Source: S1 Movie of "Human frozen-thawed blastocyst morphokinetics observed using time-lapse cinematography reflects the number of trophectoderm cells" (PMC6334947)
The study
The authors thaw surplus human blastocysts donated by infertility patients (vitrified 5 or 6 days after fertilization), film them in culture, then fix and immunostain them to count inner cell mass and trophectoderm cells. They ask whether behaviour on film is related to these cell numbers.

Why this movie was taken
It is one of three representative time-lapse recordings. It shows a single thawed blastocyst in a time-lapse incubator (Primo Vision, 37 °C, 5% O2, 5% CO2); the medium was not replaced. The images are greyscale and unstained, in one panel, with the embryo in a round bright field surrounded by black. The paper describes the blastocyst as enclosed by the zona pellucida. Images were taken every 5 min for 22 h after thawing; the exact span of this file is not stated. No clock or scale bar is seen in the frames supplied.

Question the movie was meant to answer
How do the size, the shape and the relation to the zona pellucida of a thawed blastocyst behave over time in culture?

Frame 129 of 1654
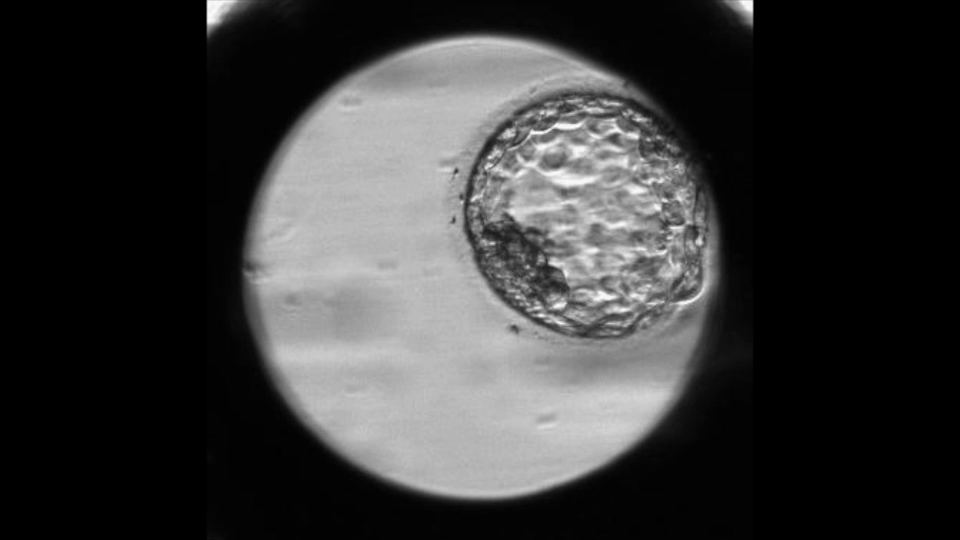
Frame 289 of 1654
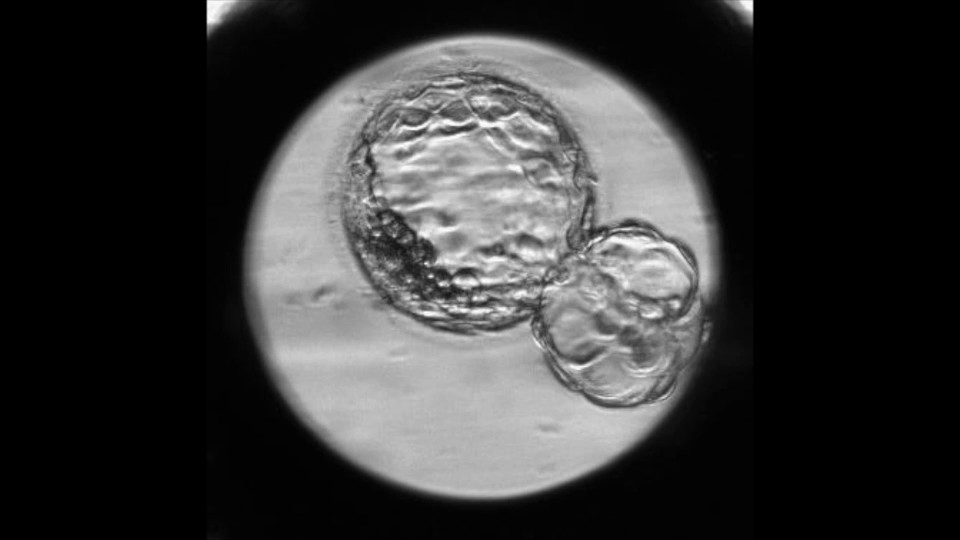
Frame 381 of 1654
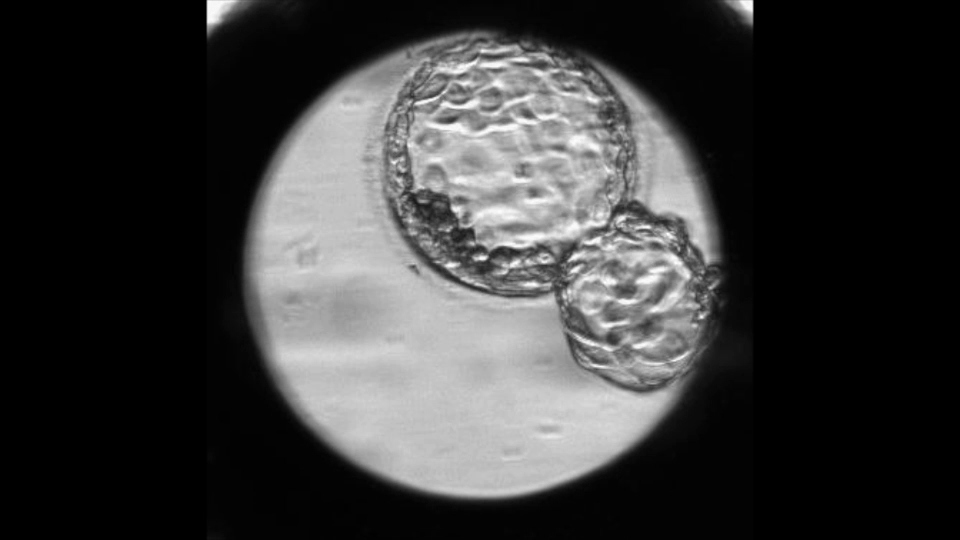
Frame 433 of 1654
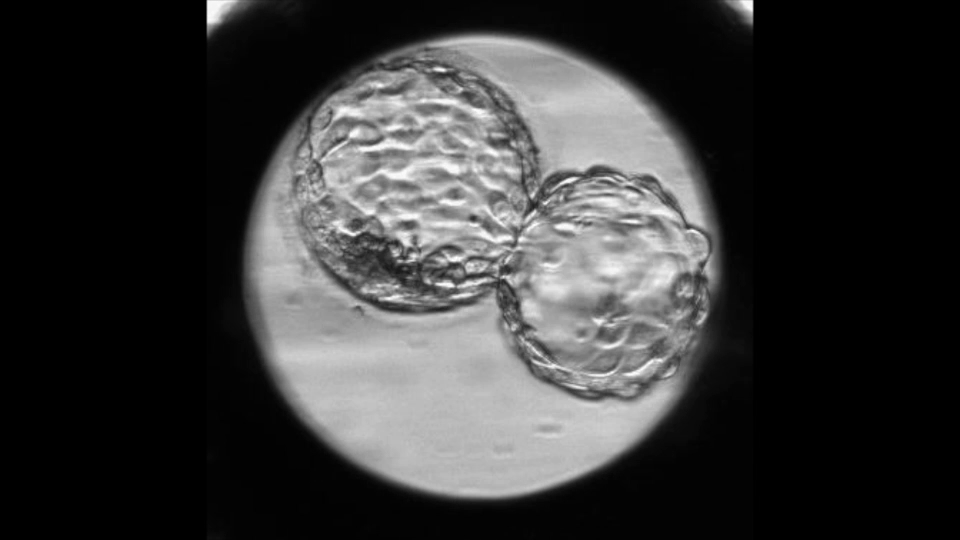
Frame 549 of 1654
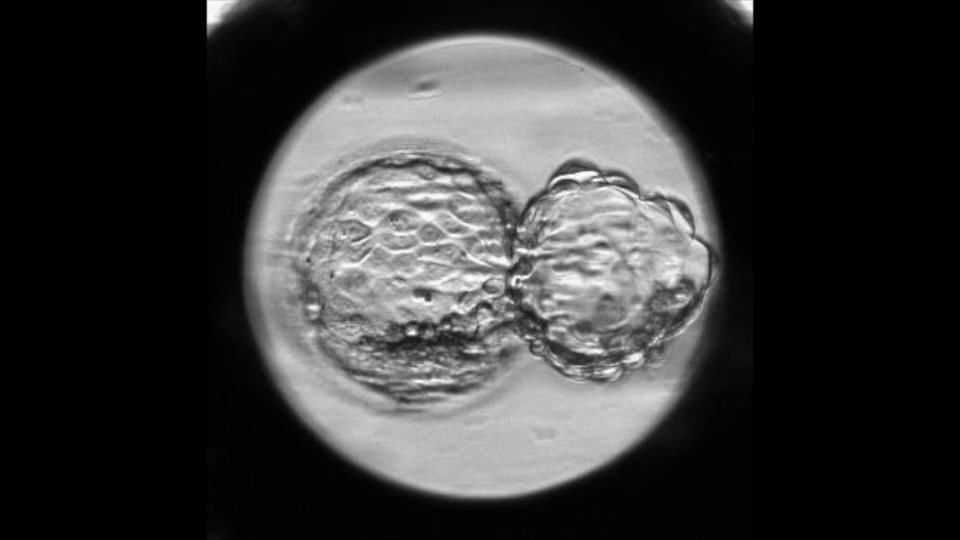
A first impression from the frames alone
Repeated losses are confined to the unconfined outer part, while the zona-enclosed part keeps its size. Seen: the hernia drops in size and its rim domes at about frames 181, 331-378, 549, 897, 1133, 1393 and 1645. Where both parts are in view (frames 284-381 and 813-945), the body inside the zona neither shrinks nor swells to match. If one cavity runs through the neck, a leak or contraction outside should also lower pressure inside. Inference: the neck may act as a cell-plugged valve, or the zona may brace the inner sheet so that only unsupported junctions open. Known: similar outer-part collapse is reported in mouse figure-of-eight hatching, so the value here is seeing it across many cycles in one thawed human embryo.

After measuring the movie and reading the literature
Only the hatched-out part of the embryo collapses
In one thawed human blastocyst squeezing out of its shell, the outside part lost size suddenly at least four times, and at the two times that could be measured cleanly the part still inside stayed the same size, a pattern the same laboratory had already counted in mouse embryos.

A blastocyst leaving its zona pellucida forms a figure of eight, one part free and one enclosed. The first reader proposed that repeated losses hit only the free part. The dye, 3D neck and 3D volume tests that a mechanism needs could not be run, so only the size pattern can be judged.

The pattern is partly real. Outer loss is seen at 3 of the 7 places listed, plus one at 289-295. Two of these 4 are clean. From 289 to 295 the free part lost about 21% of its projected area; from 325 to 337 it lost about 67% and crumpled into domed cells. Over frames 265-379 the enclosed rim kept a radius of 128.5-131.5 pixels, with area changes of 1.5% or less at each of these steps. The method can see an enclosed collapse: in S2 the radius fell from 118.5 to 89.0 in one step.

Other results go against the claim or leave it open. At 175-181 the enclosed area reads 5.9% smaller, although the circle overlaps the hernia; at 541-547 it reads 2.5% larger with a focus change. Sudden losses near 1133 and 1393 were not found, the one near 897 is slight, and by 1645 the enclosed part cannot be measured. Over the whole film the enclosed radius drifts to about 120 and ends as a small remnant. Outer outlines were drawn by hand without blinding.

The cause is inferred. The large outer loss equals about a quarter of the inner volume if both parts are spheres, and the inner radius did not grow, so fluid probably escaped to the medium. A narrow, cell-filled neck could slow flow; adhesion to the zona could equally hold the inner rim; and thickening of the inner wall, which looks possible at 295 and 337, cannot be separated from tilt. A one-way valve is not needed. Bracing by the zona alone is weakened by S2, where enclosed trophectoderm pulls away, in another embryo.

The source paper defines contraction by separation from the zona, and the passages read and Figs 1, 2, 4, 8 and 9 do not show outer-part loss. The same group had counted the pattern in mouse: outside collapse in 64 of 74 figure-of-eight blastocysts, inside collapse in none, with a similar explanation and mention of human recordings.

This is therefore a measured human example of a known pattern, from one embryo and two clean events. What is left as new is only the tight limit on inner size across those two losses.

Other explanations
1. The zona braces the inner sheet so its junctions do not open (about 20%). For: no separation from the zona in the S1 frames checked. Against: in S2 an enclosed blastocyst collapses off the zona twice, though it is another embryo, shown by the paper as having few trophectoderm cells per area.
2. The inner cavity does shrink but the rim fit misses it because cells thicken against the zona (about 15%). For: thicker-looking inner cell mass and wall at 295 and 337. Against: the embryo shifts by tens of pixels and the visible cell rows change, so tilt would look the same. Unresolved.
3. Outer fluid is pushed back inside (under 5% for the large loss). For: +2.5% inner area at 541-547, confounded by focus. Against: taking both parts as spheres, the 325-337 loss is about 25% of inner volume, which would raise the inner radius by about 8%; the measured change is -0.8%.
4. Tilt or focus mimics outer shrinkage (about 5% for 325-337, where the rim crumples; clearly more likely for the smaller events, 175-181 and 541-547).

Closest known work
Nearest: PMC5383253 (opened), Akita group, mouse time-lapse. Of 74 figure-of-eight hatching blastocysts, 64 (86.5%) had outside collapse, median 2 each, and 0 of 74 had inside collapse; 4 of 9 unhatched blastocysts had inside collapse. It says earlier human video recordings also show outside collapse, and suggests lack of zona resistance with flow from inside to outside. Same: repeated outer-only loss and the basic explanation. Left as new: one thawed human embryo, with inner size measured across each of 2 clean losses to within about 1.5% of area. That paper required an area loss of 50% or more, which only the 325-337 event reaches here.
PMC6334947 (source, opened): contraction within the zona only.
PMC10546075, PMC6993169, PMC11247853: not opened, openings only; human blastocyst collapse and outcome.

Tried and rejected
A texture mask for both parts leaked into the background. Automatic radial tracing of the hernia followed internal edges; only hand polygons are used. Inner wall or inner-cell-mass thickness as a pressure gauge was dropped because the embryo rolls and shifts. Places near 897, 1133 and 1393 were not kept as losses: no clear sudden drop. Place 1645 was dropped for the inner-outer comparison because the inner part is not measurable. Events 175-181 and 541-547 are kept as outer losses but not as evidence for a steady inner part.

